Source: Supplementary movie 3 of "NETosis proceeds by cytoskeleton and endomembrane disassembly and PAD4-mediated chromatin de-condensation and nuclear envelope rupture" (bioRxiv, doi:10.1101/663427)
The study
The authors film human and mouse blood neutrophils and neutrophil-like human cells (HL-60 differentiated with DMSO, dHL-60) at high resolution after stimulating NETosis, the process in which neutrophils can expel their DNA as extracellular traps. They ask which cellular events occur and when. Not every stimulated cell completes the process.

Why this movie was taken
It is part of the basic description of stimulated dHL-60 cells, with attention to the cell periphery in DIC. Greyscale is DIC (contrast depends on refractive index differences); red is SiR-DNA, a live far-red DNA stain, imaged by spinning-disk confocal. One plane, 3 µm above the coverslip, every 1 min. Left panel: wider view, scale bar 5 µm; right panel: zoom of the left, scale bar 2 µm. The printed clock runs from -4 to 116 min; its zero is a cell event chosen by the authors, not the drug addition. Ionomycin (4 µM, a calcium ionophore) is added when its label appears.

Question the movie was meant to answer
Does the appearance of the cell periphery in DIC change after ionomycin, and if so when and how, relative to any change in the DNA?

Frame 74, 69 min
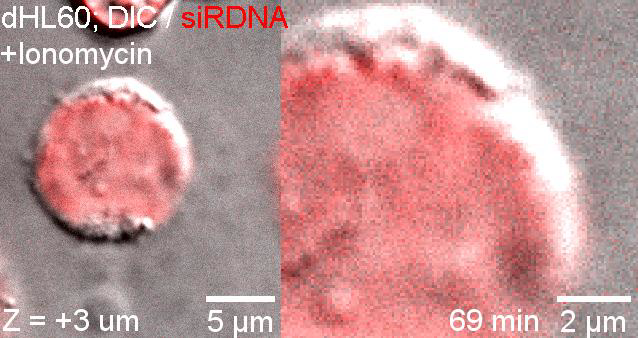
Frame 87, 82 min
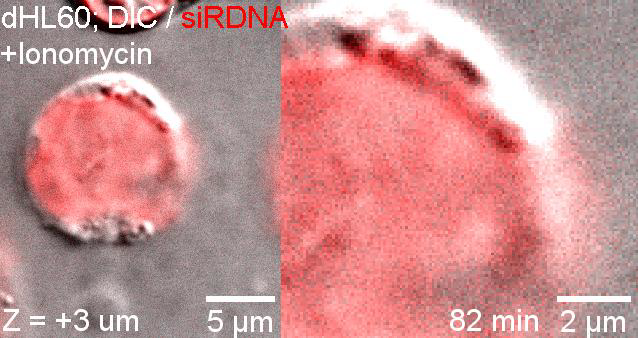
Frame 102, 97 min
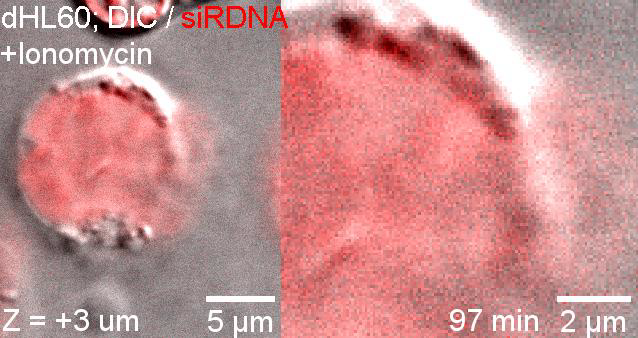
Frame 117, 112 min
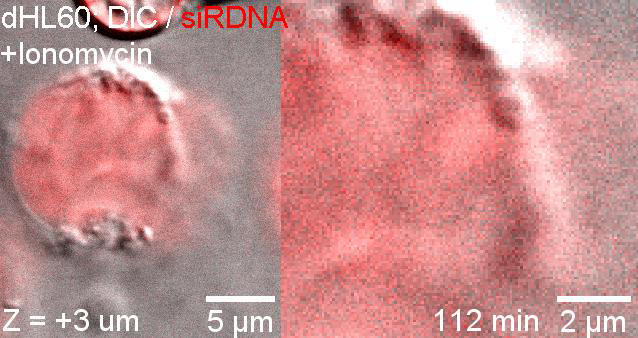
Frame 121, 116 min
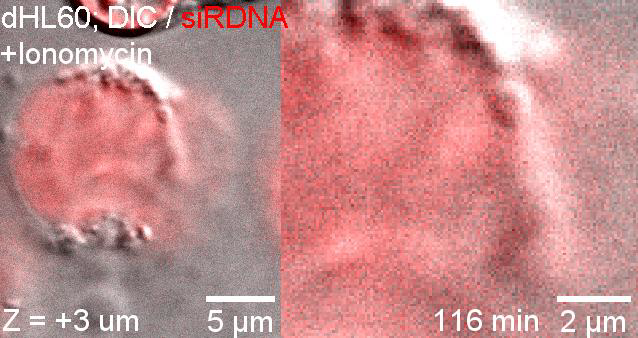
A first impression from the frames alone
A sharp refractive boundary appears across the presumed breach while DNA lies on both sides of it. Seen: at 82 min the strong rim ends abruptly and a soft DNA fringe lies past it. From about 92 min, and clearly at 105-116 min, a thin bright line with a dark, partly beaded inner edge runs on from the end of the thick rim along the former margin, with SiR-DNA inside and outside. A simple open hole should not gain a boundary as DNA flows through it. Inference: (a) a residual cortex, vimentin or lamina mesh could filter chromatin; (b) the membrane could be intact in this plane, with DNA escaping above or below and spreading beside it; (c) the line could be a density step where compressed gel meets dilute gel. Option (b) would move the exit site and would explain the halo's smooth, rounded front.

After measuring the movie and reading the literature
Old cell edge persists beside escaping DNA
In this one cell the edge seen between inner and escaped DNA is not new: it is the cell's old margin, dimmed but in the same place, and the escaped DNA later spreads along its outer side.

When a neutrophil expels its DNA, does the old cell edge vanish where the DNA leaves? The first reader saw a refractive line gained between the chromatin body and the escaped halo after 92 min, and argued that an open hole should not acquire a boundary.

What decides the mechanism is missing: this cell has no membrane marker and only one plane. I tested where DNA first exits from its arrival times, and the result is inconclusive.

In this one cell the line is real but not gained. The flank rim can be followed in DIC from 55 to 116 min at nearly the same place. It is display-saturated until about 69-75 min, dims to about 205-220 by 77-83 min, and then holds (background 151). Its width, about 1 um, does not narrow to a new thin line. DNA is outside by 68-69 min, earlier than stated.

Outside DNA appears almost at once over a broad sector, from -8 to +52 degrees, then climbs along the outer face of the rim: -20 degrees at 74 min, -28 at 81, -36 at 94, -44 at 108. The climb is clear. The starting point is not: the farthest band is reached first at -12 to -4 degrees, where the rim persists, and DIC is nearly blind lower down. So a breach low on the flank, an exit above the plane, or seepage near the rim's lower end all remain possible. Dimming follows DNA arrival by a median 8 min, but the correlation is not significant (0.45, p = 0.14), and at one angle dimming came first. Index matching is therefore inference.

A gel-density step alone is less likely: the halo's own front gives a DIC excess of at most about +18, the old margin +47 to +68. In Movie 13, marked membrane keeps most of its DIC contrast and the marker-free gap 10-30%. This favours a remnant without proving it. The dark stripe in the red signal on the line is largely clipping.

Of five other movies opened, one shows the same arrangement clearly, a mouse neutrophil. A wild-type dHL-60 cell in Movie 19 loses its rim on the exit side, and Movie 13 keeps only a weak trace. The behaviour is not general.

The source already reports a large local hole with the rest of the membrane remaining (Fig 4A, Movie 13), and Neubert et al. a localised rupture point. What is left as new is the slow spread of DNA along a persisting edge, measured in one cell: a modest detail of known local rupture.

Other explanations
(A) New boundary formed during DNA flow, as titled: about 2%. The line is already there at 55 min at the same place.
(B) Gel-density step without a remnant (reader's c): about 15%. For: the halo's own front gives weak DIC excess (+10 to +18 at 84-95 min; about zero to +4 by 109-115), and the CAAX gap in Movie 13 keeps broad DIC contrast. Against: the old margin gives +47 to +68 for an in-plane SiR step of 22-53, and keeps the old rim's place and width. In-plane SiR and depth-integrated DIC are not strictly comparable, and local background rises to 155-161 late, so the margin excess is somewhat overstated.
(C) Leaky or meshwork cortex, DNA filtering through (reader's a): about 12%. For: near-simultaneous onset over -8 to +52 deg, which includes a stretch where the rim persists. Against: above -8 deg outside DNA arrives in angular order over 39 min; the source reports actin and peripheral vimentin already disassembled (supplement).
(D) Intact in this plane, exit above or below (strict b): about 25%, included in the 65% above. For: near-simultaneous onset, DIC null at the supposed gap, one plane. Against: no clear SiR step at +16 to +40 deg; little halo at z = 0 in Movie 1. Exit above is not excluded.
(E) Focus, drift or other: about 6% for the line; the dark R-minus-G stripe is largely a display artefact.

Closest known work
Nearest: the source preprint's Fig 4A / Movie 13 (opened): a local hole with the rest of the marked membrane remaining. Nearest other paper opened: PMC6138659, Neubert et al. 2018 (passages only): chromatin swelling ruptures the membrane at a localised 'rupture point', often where the nucleus is closest to the membrane; PKH26 membrane stain before release. Same: local rupture, then gel release. Different: PMA-treated human neutrophils; no residual DIC edge inside the DNA cloud in the passages read. Left as new: only the angular spread of outside DNA along a persisting edge, measured in one cell.
Not opened: PMC7502743 (authors' reply on actin), PMC10418979 (NETosis stages). PMC7132277, the published version of the source, is not in the open collection.

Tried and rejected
First peak search used too narrow a window (pinned at x = 529); discarded and redone. The dark R-minus-G stripe as a DNA-free gap: rejected, red clipping. The end of the bright rim as the edge of the hole: not usable, DIC is near its null there. Exit first at +20 to +52 deg: my first reading, withdrawn, because -8 to +16 deg starts at the same time and r 87-95 starts at -12 to -4 deg. Movie 19 looked like a repeat in single frames, but averages show the rim lost on the exit side. Movie 1 dHL-60 as a repeat: rejected, apparently the same cell. Movie 13 DIC minima are noise-biased and include gel fall-off, so are rough bounds only.

